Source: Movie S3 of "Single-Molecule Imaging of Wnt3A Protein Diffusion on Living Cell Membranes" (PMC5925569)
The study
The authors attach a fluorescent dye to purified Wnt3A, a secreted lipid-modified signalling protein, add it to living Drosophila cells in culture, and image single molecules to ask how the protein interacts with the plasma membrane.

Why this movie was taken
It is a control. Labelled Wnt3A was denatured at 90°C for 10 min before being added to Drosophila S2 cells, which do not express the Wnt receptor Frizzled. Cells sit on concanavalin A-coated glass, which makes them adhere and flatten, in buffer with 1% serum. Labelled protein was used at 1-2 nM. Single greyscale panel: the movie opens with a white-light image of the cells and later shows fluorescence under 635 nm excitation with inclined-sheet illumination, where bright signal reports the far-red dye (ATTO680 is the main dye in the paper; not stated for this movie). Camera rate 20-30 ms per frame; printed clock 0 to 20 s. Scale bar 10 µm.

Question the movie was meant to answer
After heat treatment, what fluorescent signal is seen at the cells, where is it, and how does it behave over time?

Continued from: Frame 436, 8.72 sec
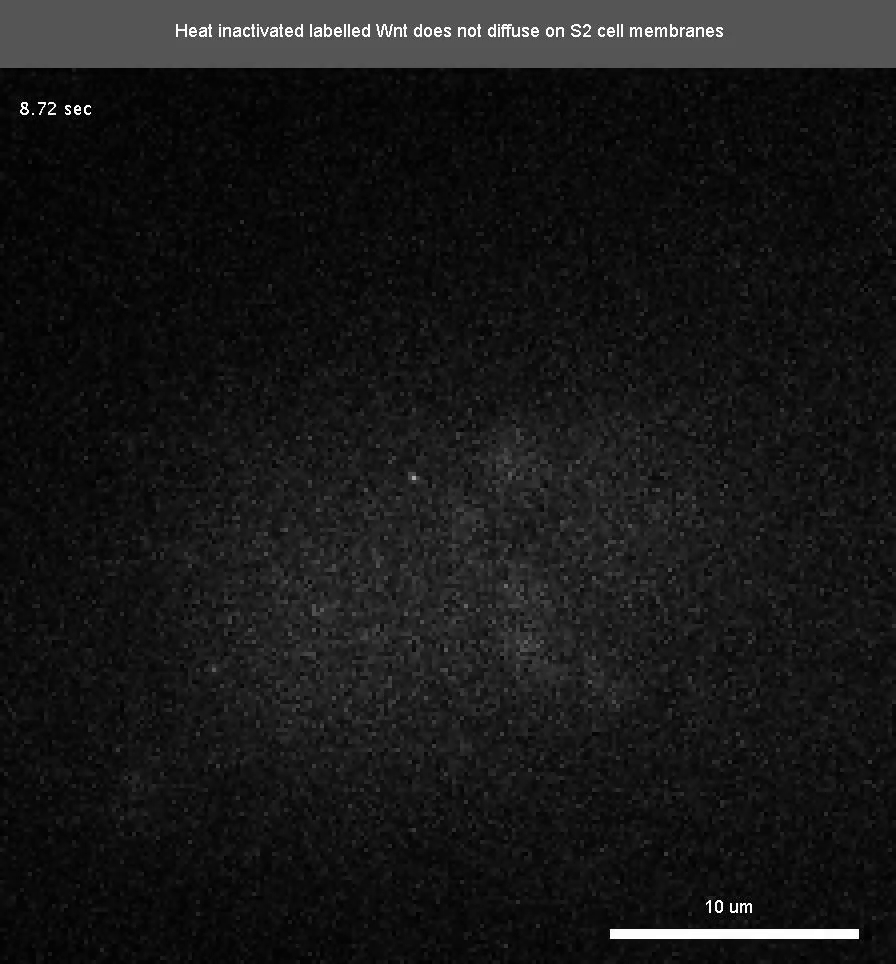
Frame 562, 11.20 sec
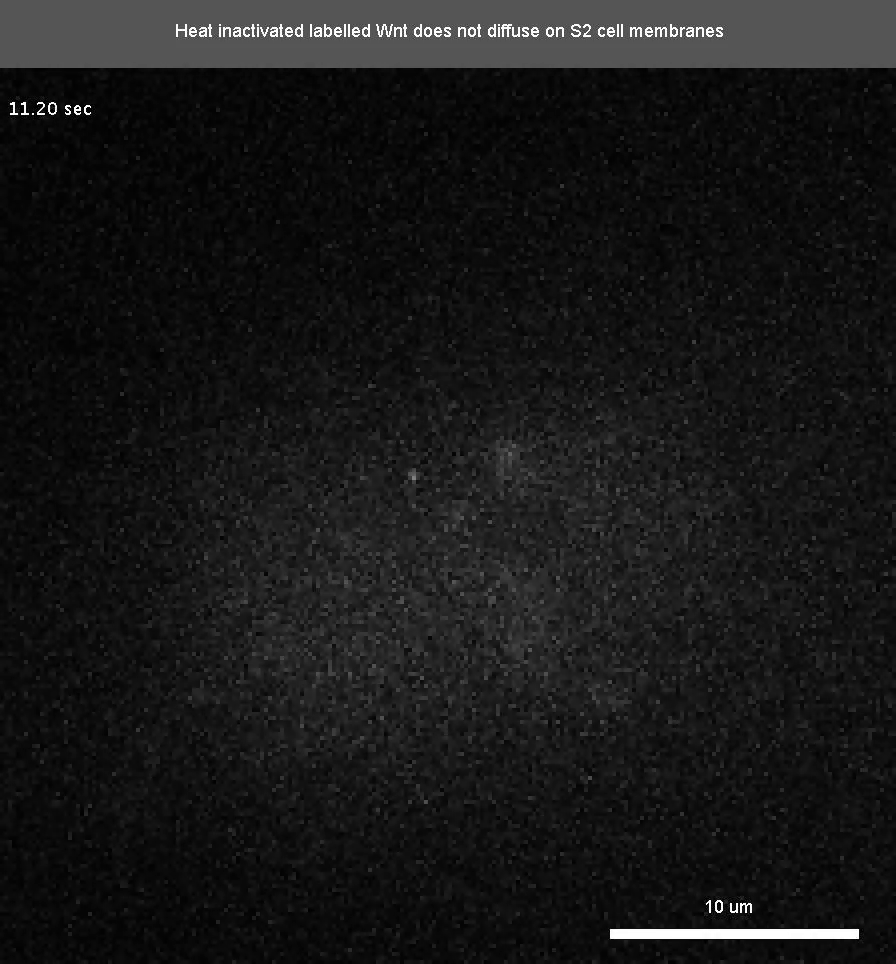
The denatured Wnt3A next to the S2 cell is still held in place, with no sign of exchange or creep. The punctum outside the rim keeps its position to about 0.02 µm when averaged over a second, and its brightness is steady apart from photon noise. Over 11 s this implies a diffusion coefficient of roughly 0.00001 µm²/s or less, about five orders of magnitude below the free lipid-like diffusion used for comparison. That fits unfolded protein adsorbed to the coated glass.

Visits by other particles become rarer after 9 s. At 8.88-8.96 s a spot about 3 µm from the punctum moves about 0.4 µm, close to where a spot rested at 6.88-7.00 s, and a bright one flashes for a single frame at 8.96 s by the granular cluster. A faint spot about 10.5 µm from the punctum at 9.96 s, next to a small isolated ring-shaped body seen in white light, lasts one frame.

The haze near the cell persists with only small fluctuations. Because the anchored particle lies off the visible cell, its immobility says little about the membrane itself; the evidence there is that no trackable molecules appear.

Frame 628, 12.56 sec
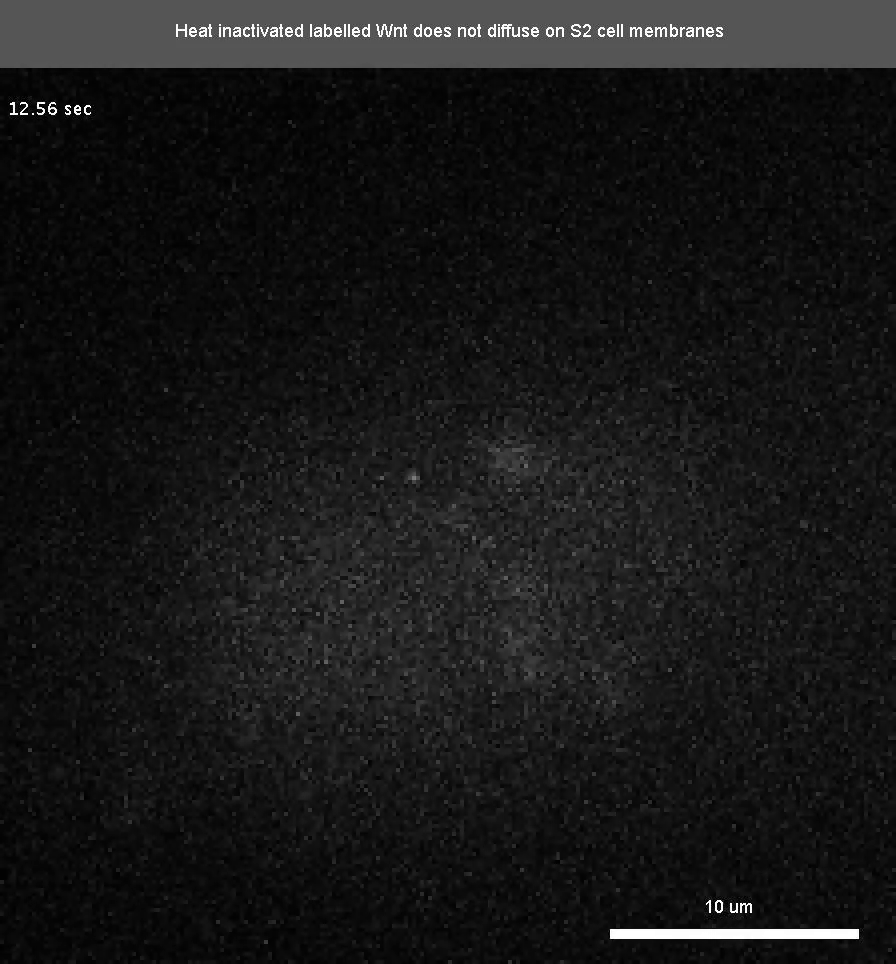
The heated Wnt3A continues as one long-lived attachment with rare brief contacts, and nothing joins the S2 cell in a trackable form. The anchored punctum stays at the same spot to 12.56 s with steady brightness. Lasting this long under illumination without one dark frame fits a small aggregate carrying several dyes or an unusually durable single dye; no clear brightness step separates them, and a stable contaminant is not excluded.

One weak particle appears about 10 µm from the anchored punctum at 11.96 s, moves about 0.9 µm by 12.08 s and is gone by 12.12 s. It passes beside the same small ring-shaped body where a spot flashed at 9.96 s. Its pace, about 1 µm²/s, suits an aggregate drifting through focus or skimming the surface better than a protein fixed to glass or a single molecule free in solution.

The haze keeps its patchy layout. Over 12 s the two upper patches lose roughly a tenth to a fifth of their excess signal and the others hardly change. Such slow fading in fixed places suits autofluorescence or granules holding many dyes, though exchange with protein in solution could also maintain it.

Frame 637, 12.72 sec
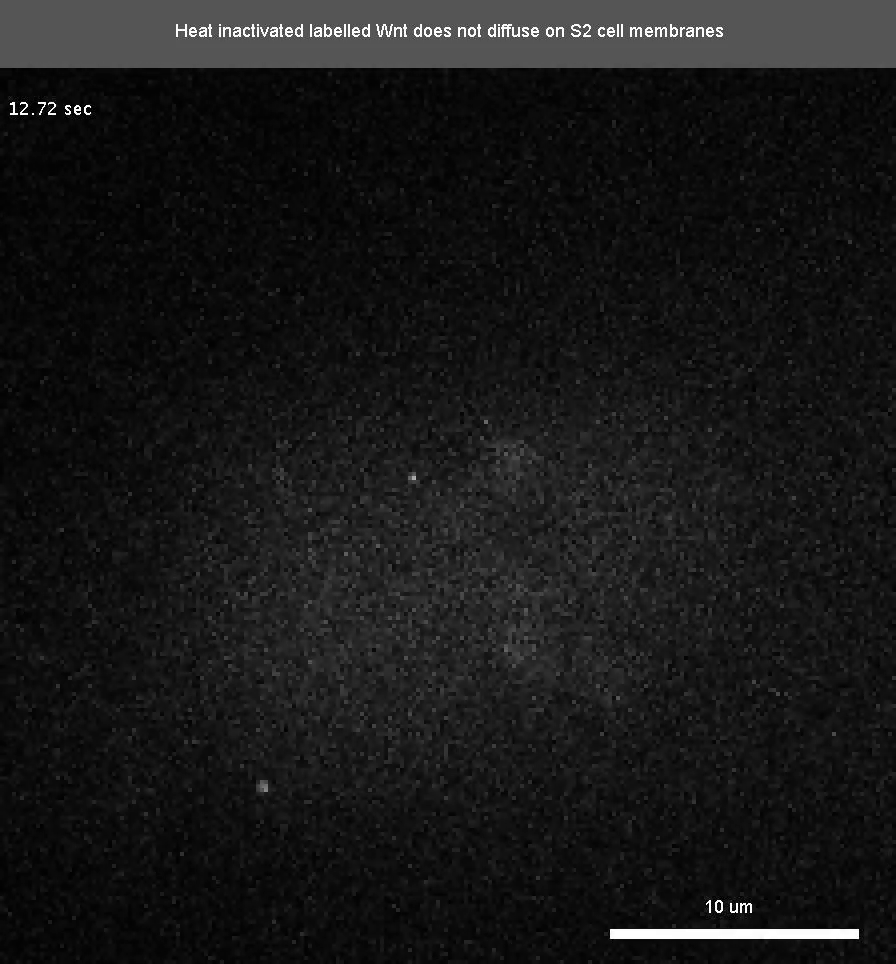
A heated Wnt3A particle appears to land and stick on the large granular cluster, about 14 µm from the long-anchored punctum. The site is dark from the start of fluorescence through 12.60 s, reaches nearly full brightness in one frame at 12.64 s, and stays within about a tenth of a micrometre through 12.72 s. Protein arriving from solution and adsorbing at once would produce this abrupt onset. Free lipid-like diffusion at 1 µm²/s would typically carry it about 0.6 µm in 80 ms, so it already looks restrained, though three frames cannot show whether the hold is lasting. A dye leaving a long dark state on protein already bound would look similar. Its image is nearly as sharp as that of the anchored punctum, so it sits in focus and gives no sign of being a large aggregate. The cluster surface is probably the sticking site, if the white-light and fluorescence images align.

A faint spot about 7 µm from the newcomer shows only at 12.64 s, perhaps protein passing through focus, but it is near the noise. The older punctum keeps its place and brightness. The haze persists, and no molecule can be tracked across the S2 cell.

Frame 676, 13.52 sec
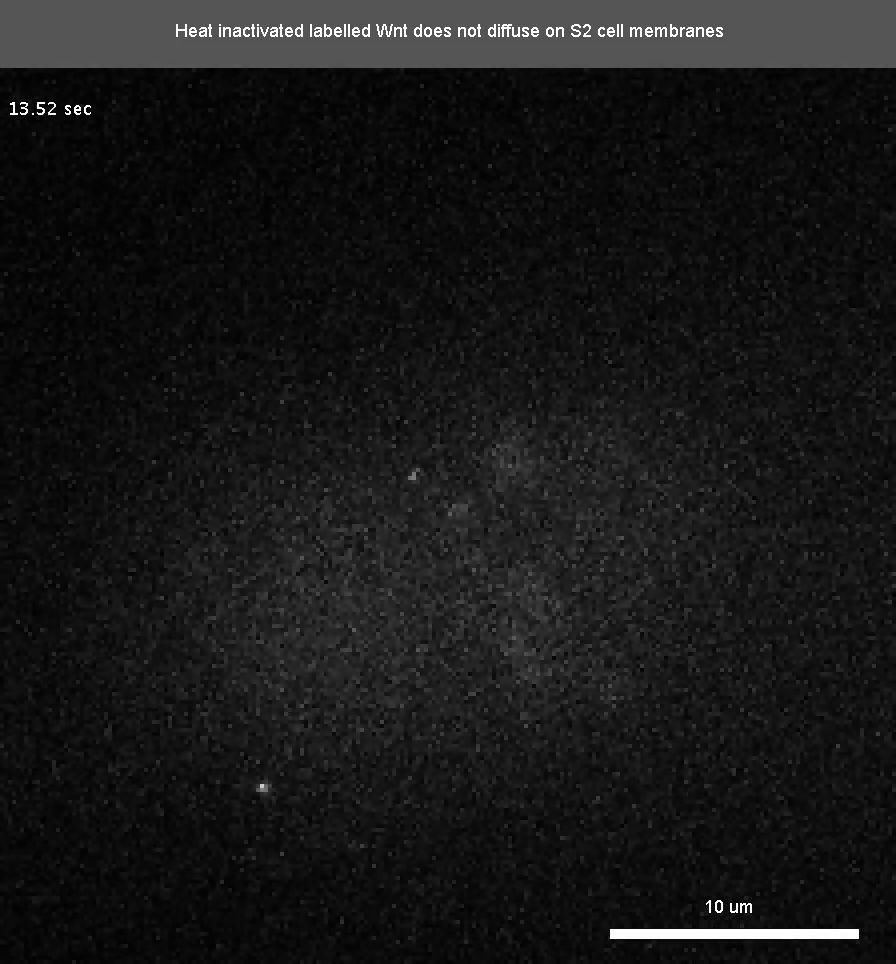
The newly landed Wnt3A particle is holding on as a second fixed attachment. It stays within about 0.1 µm from 12.64 to 13.52 s, when free lipid-like diffusion at 1 µm²/s would typically carry it about 1.9 µm. This strengthens the case for adsorption of unfolded protein, here to the granular cluster rather than to clean glass. Its brightness and width fluctuate only as photon noise would allow.

A broad, changing spot appears about 2.5 µm from it at 12.80 s, shifts by about a micrometre over the next 0.2 s while blurring in and out, and is gone after 13.00 s. Such movement is too slow for a freely dissolved single protein, so it is probably an aggregate drifting just above the surface or briefly touching it. A spot about 3.5 µm away at 13.24 s cannot be linked to it.

The older punctum remains fixed. A blurred patch about 2.4 µm from it, toward the S2 cell, is visible at 13.52 s; it coincides with one of the fixed hazy granules and does not stand out as a new molecule, so it gives no evidence of membrane diffusion.

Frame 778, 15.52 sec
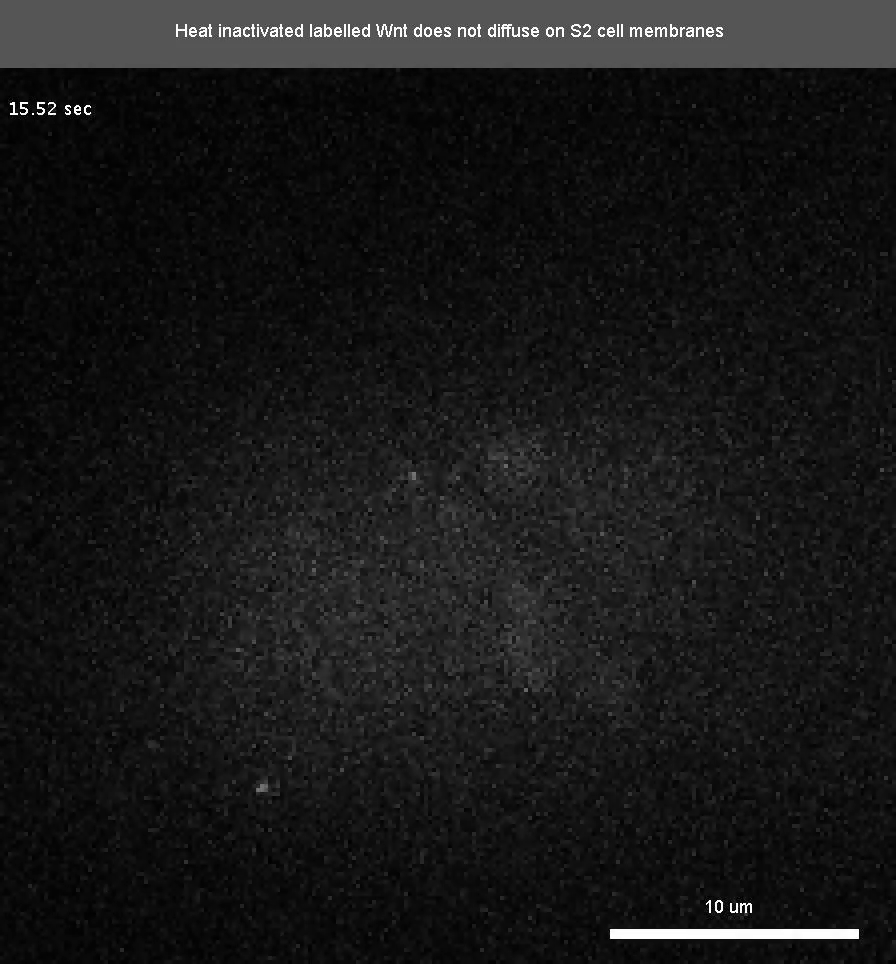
The second heated Wnt3A attachment now behaves like a single dye molecule on a fixed protein. It has held its spot for 2.9 s, long enough for free lipid-like diffusion at 1 µm²/s to carry it about 3.4 µm, and at 15.04-15.08 s it goes completely dark for two frames, then returns at full brightness in exactly the same place by 15.12 s. An all-or-none blink with recovery is expected of one emitter; an aggregate with several independent dyes would be unlikely to switch off together. It also shows that a dark interval need not mean the protein has left. The older punctum beside the S2 cell's rim stays fixed and shows no such dark interval.

A weaker signal on the granular cluster, about 8 µm from the second attachment, strengthens from about 13 s to 14.6 s and then drops to a faint level, so the cluster holds protein at more than one site.

At 14.88 s a bright, broad spot appears about 6 µm from the second attachment, with a dimmer one about 3 µm from the older punctum. Neither is visible at 15.00 s, so they are probably aggregates or molecules touching briefly or crossing focus. Another spot holds still from 15.08 to 15.16 s. The haze keeps its layout, and nothing can be followed across the cell.

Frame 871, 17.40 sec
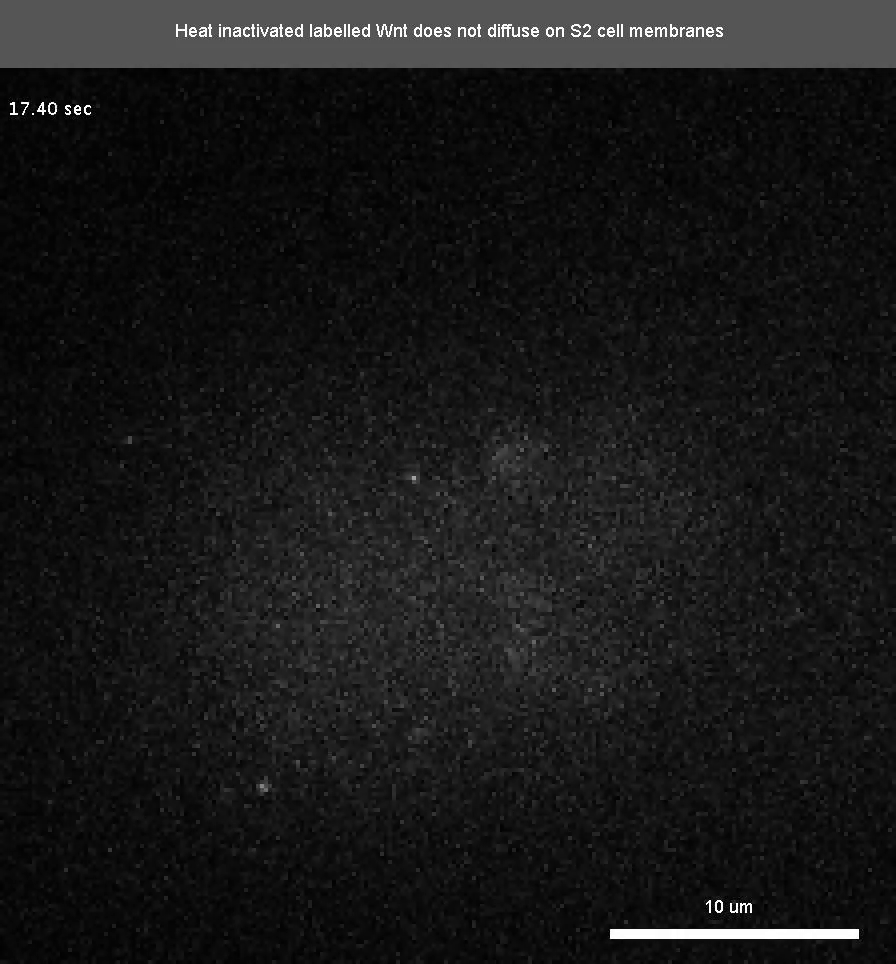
The heated Wnt3A remains in two fixed attachments, and the second blinks again. After a partial loss at 15.64 s it is completely dark from 15.68 to 15.76 s and returns at full brightness in the same place at 15.80 s. A second all-or-none dark interval strengthens the reading of one dye on protein that never left. The attachment has stayed put for almost 4.8 s, when free lipid-like diffusion at 1 µm²/s would typically carry it about 4.4 µm. The punctum near the S2 cell's rim keeps its place through 17.40 s.

The weak site about 11.5 µm from the older punctum, faintly lit since the start, brightens about threefold from 16.20 to 16.52 s and then falls back. Dye fluctuation on protein already there, or a second molecule caught briefly by a sticky patch, would both fit.

Other visitors are brief. A broad particle drifts about 0.8 µm beside the granular cluster from 15.76 to 16.00 s, close to where one hovered in the first second. A spot about 1 µm from the second attachment holds still from 16.04 to 16.32 s, and another moves about 0.5 µm between 16.76 and 16.84 s. These are probably short-lived contacts and slowly drifting aggregates.

The haze keeps its layout, and no molecule can be tracked across the cell.

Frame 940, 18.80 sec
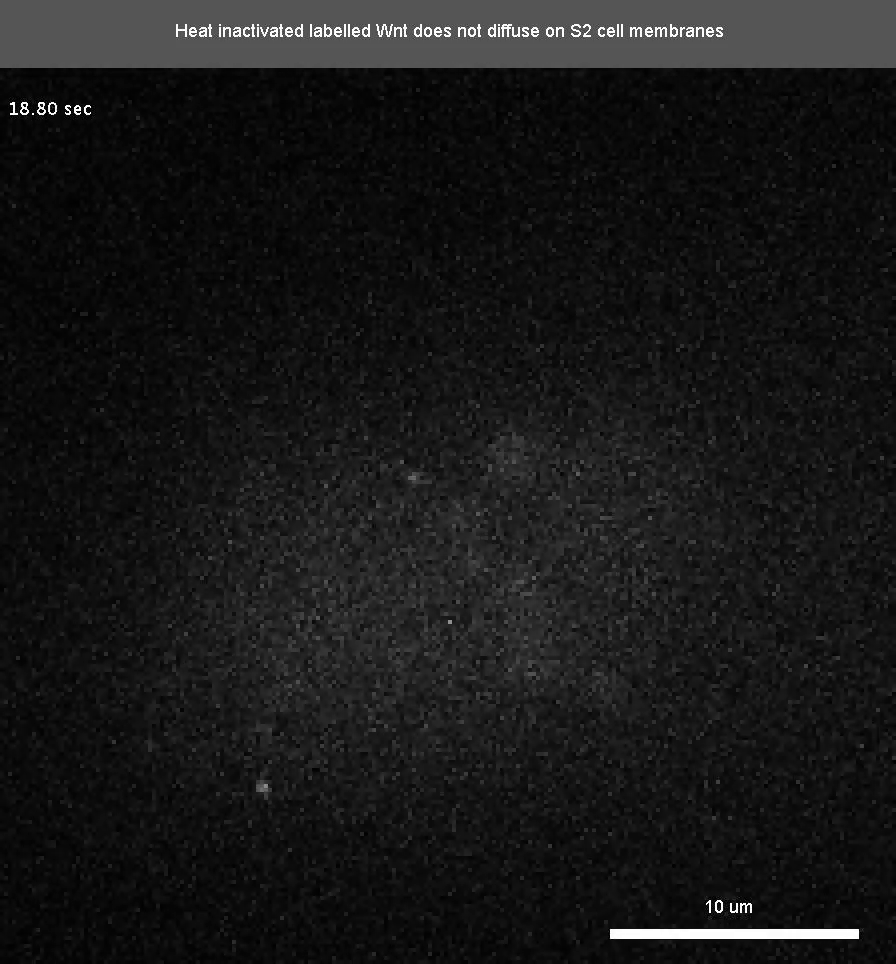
The heated Wnt3A remains fixed at its two long-lived attachments, while one weakly held particle creeps. The second attachment keeps its place and stays bright to 18.80 s, now 6.2 s after landing, when free lipid-like diffusion at 1 µm²/s would typically carry it about 5 µm. The older punctum near the S2 cell's rim is steady and unmoved.

A dim, blurred spot about 10 µm from the older punctum is detected in most frames up to 17.88 s and shifts by about 0.9 µm from 17.40 s before vanishing by 17.92 s. The near-continuous sequence supports one particle rather than successive visitors. Its slow pace, a few tenths of a square micrometre per second, suggests an aggregate loosely touching a surface or drifting just above it. It moves beside the small ring-shaped body where spots also passed at 9.96 and 11.96-12.08 s, so that body may be a weakly sticky surface or may itself move.

The weak site noted at 17.40 s returns to its usual faint level. Spots at 18.00-18.08 s are similarly brief. The haze persists, and no track forms across the cell.

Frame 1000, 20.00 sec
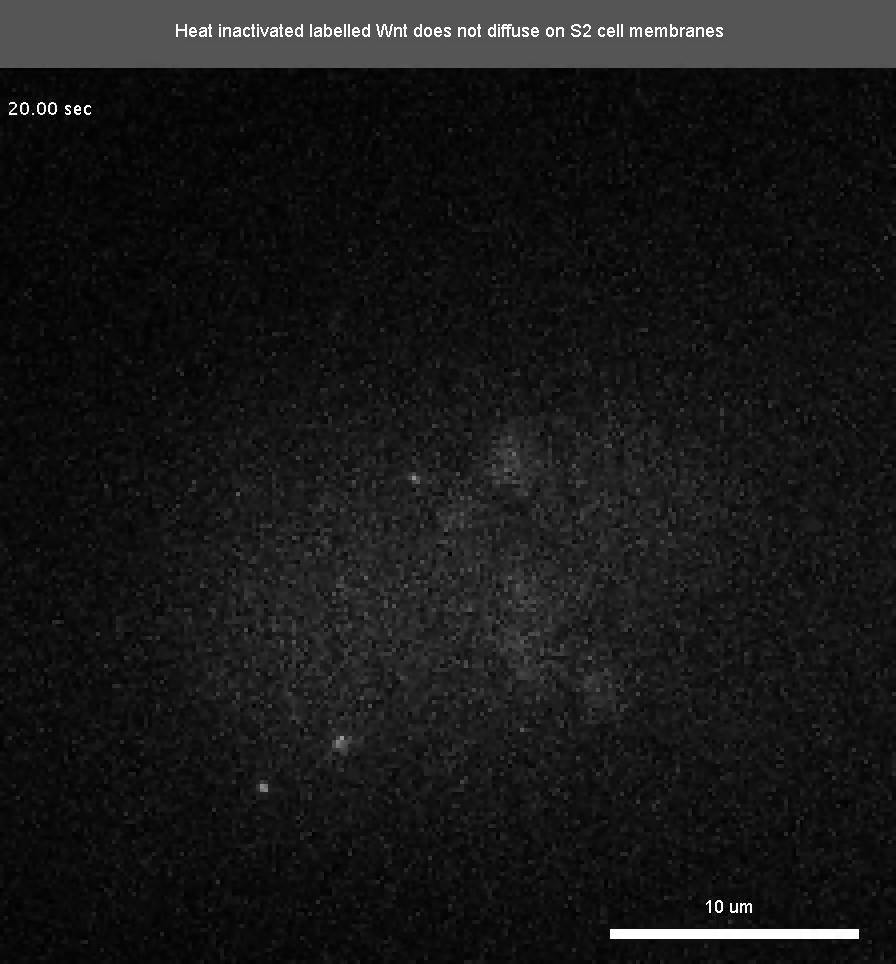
The heated Wnt3A ends as it began: a few particles fixed outside the S2 cell, and none seen diffusing over the cell body. The punctum near the rim has held its place for 20 s, and the second attachment for 7.4 s, when free lipid-like diffusion at 1 µm²/s would typically carry molecules about 9 and 5.4 µm. The second attachment dims by about a third around 19.8 s and recovers. At 20.00 s a bright, broad spot appears about 3.6 µm from it. It is probably another aggregate touching a surface or crossing focus; the movie ends before its hold can be tested.

At about 19.65 s all the hazy patches in the cell's fringe brighten within a few frames, and the cell body brightens slightly with them. The glow of the open area and the anchored punctum do not change. A rise shared by the cell's own structures, but not by labelled protein elsewhere, argues against protein arriving or a general increase in illumination. It favours autofluorescence or dye held inside the granules, with a local change in excitation or in the cell's depth as possible triggers.

If the palmitoleate survived heating, a lipid alone does not give visible mobile binding here, which suggests the native fold may matter. Heating could also have buried the lipid in aggregates or depleted free protein; this single field cannot exclude either.

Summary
Wnt3A is a lipid-modified secreted signal. Here it was heat-denatured and offered to S2 cells lacking its receptor Frizzled, so any membrane binding would need other surface molecules or exposed lipid. The white-light image at 0 s shows a partly spread cell with a granular fringe, beside coarse clusters that are probably debris. In fluorescence, the denatured protein forms a few fixed puncta, and no particle is seen over the cell body. One punctum, 5-6 µm outside the rim, holds its place and brightness to 20 s. Another, on a granular cluster, brightens between about 1.4 and 2.0 s and is lost in one step at 2.72-2.76 s, through bleaching or release. A third appears on the same cluster between 12.60 and 12.64 s and stays to the end, with complete dark intervals at 15.04-15.08 and 15.68-15.76 s. Brief visitors to the open area either hold still for a few frames or drift about 0.4-1.3 µm before vanishing, as at 5.12, 7.04, 12.80 and 17.40 s. Adsorption of unfolded protein, with aggregates touching down or crossing focus, explains this best.

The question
The signal is sparse: long-lived fixed puncta away from the cell body, short-lived spots, and stationary haze over granules in the fringe. A spot as bright as the anchored punctum would have been detected over the cell body, yet none was in 20 s, while the open area beside it gave over 100 detections. The authors' movie of native labelled Wnt3A near S2 cells shows about 10-20 spots per frame early on, against about one here, though concentration and display may differ.

The movie answers partly. It supports the printed title, that heated Wnt does not diffuse on the membrane, for the visible cell. Some visitors in the open area do move at roughly 0.3-2 µm²/s, overlapping with membrane diffusion. They are probably aggregates, but a thin unseen skirt there cannot be excluded. Without native Wnt3A alongside, under the same conditions, it cannot show that folding is what matters.

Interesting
1. The attachment from 12.64 s switches on in one step and twice goes fully dark before returning, as one dye would. The anchored punctum never blinks in 20 s. Denatured protein may therefore be present as both single molecules and multi-dye aggregates, or the anchored punctum may be a contaminant. Moderate confidence for the first, low for the second. Count bleaching steps at higher power, and image dye-free and centrifuged samples.

2. Each hazy patch overlies a granule or ring-shaped body in the fringe, and all brighten together near 19.65 s with the cell body while the open area does not. Similar bright patches over granules appear in the authors' labelled-albumin control, so they are probably not specific to Wnt3A. Moderate confidence in the location; low on autofluorescence versus trapped dye. Image before adding protein, and compare emission spectra.

3. Drifting visitors favour the open area, where a faint line lies about 13 µm from the rim, as far out as skirt edges in the native Wnt3A movie. If it is a skirt edge, some heated protein may be moving on membrane. Low confidence, because the line may be on the glass. Repeat with a membrane marker, and on cell-free coated glass. Preferential sticking to debris is not supported: about half of the weak lasting sites lie on clusters, which cover about 40% of the area examined.

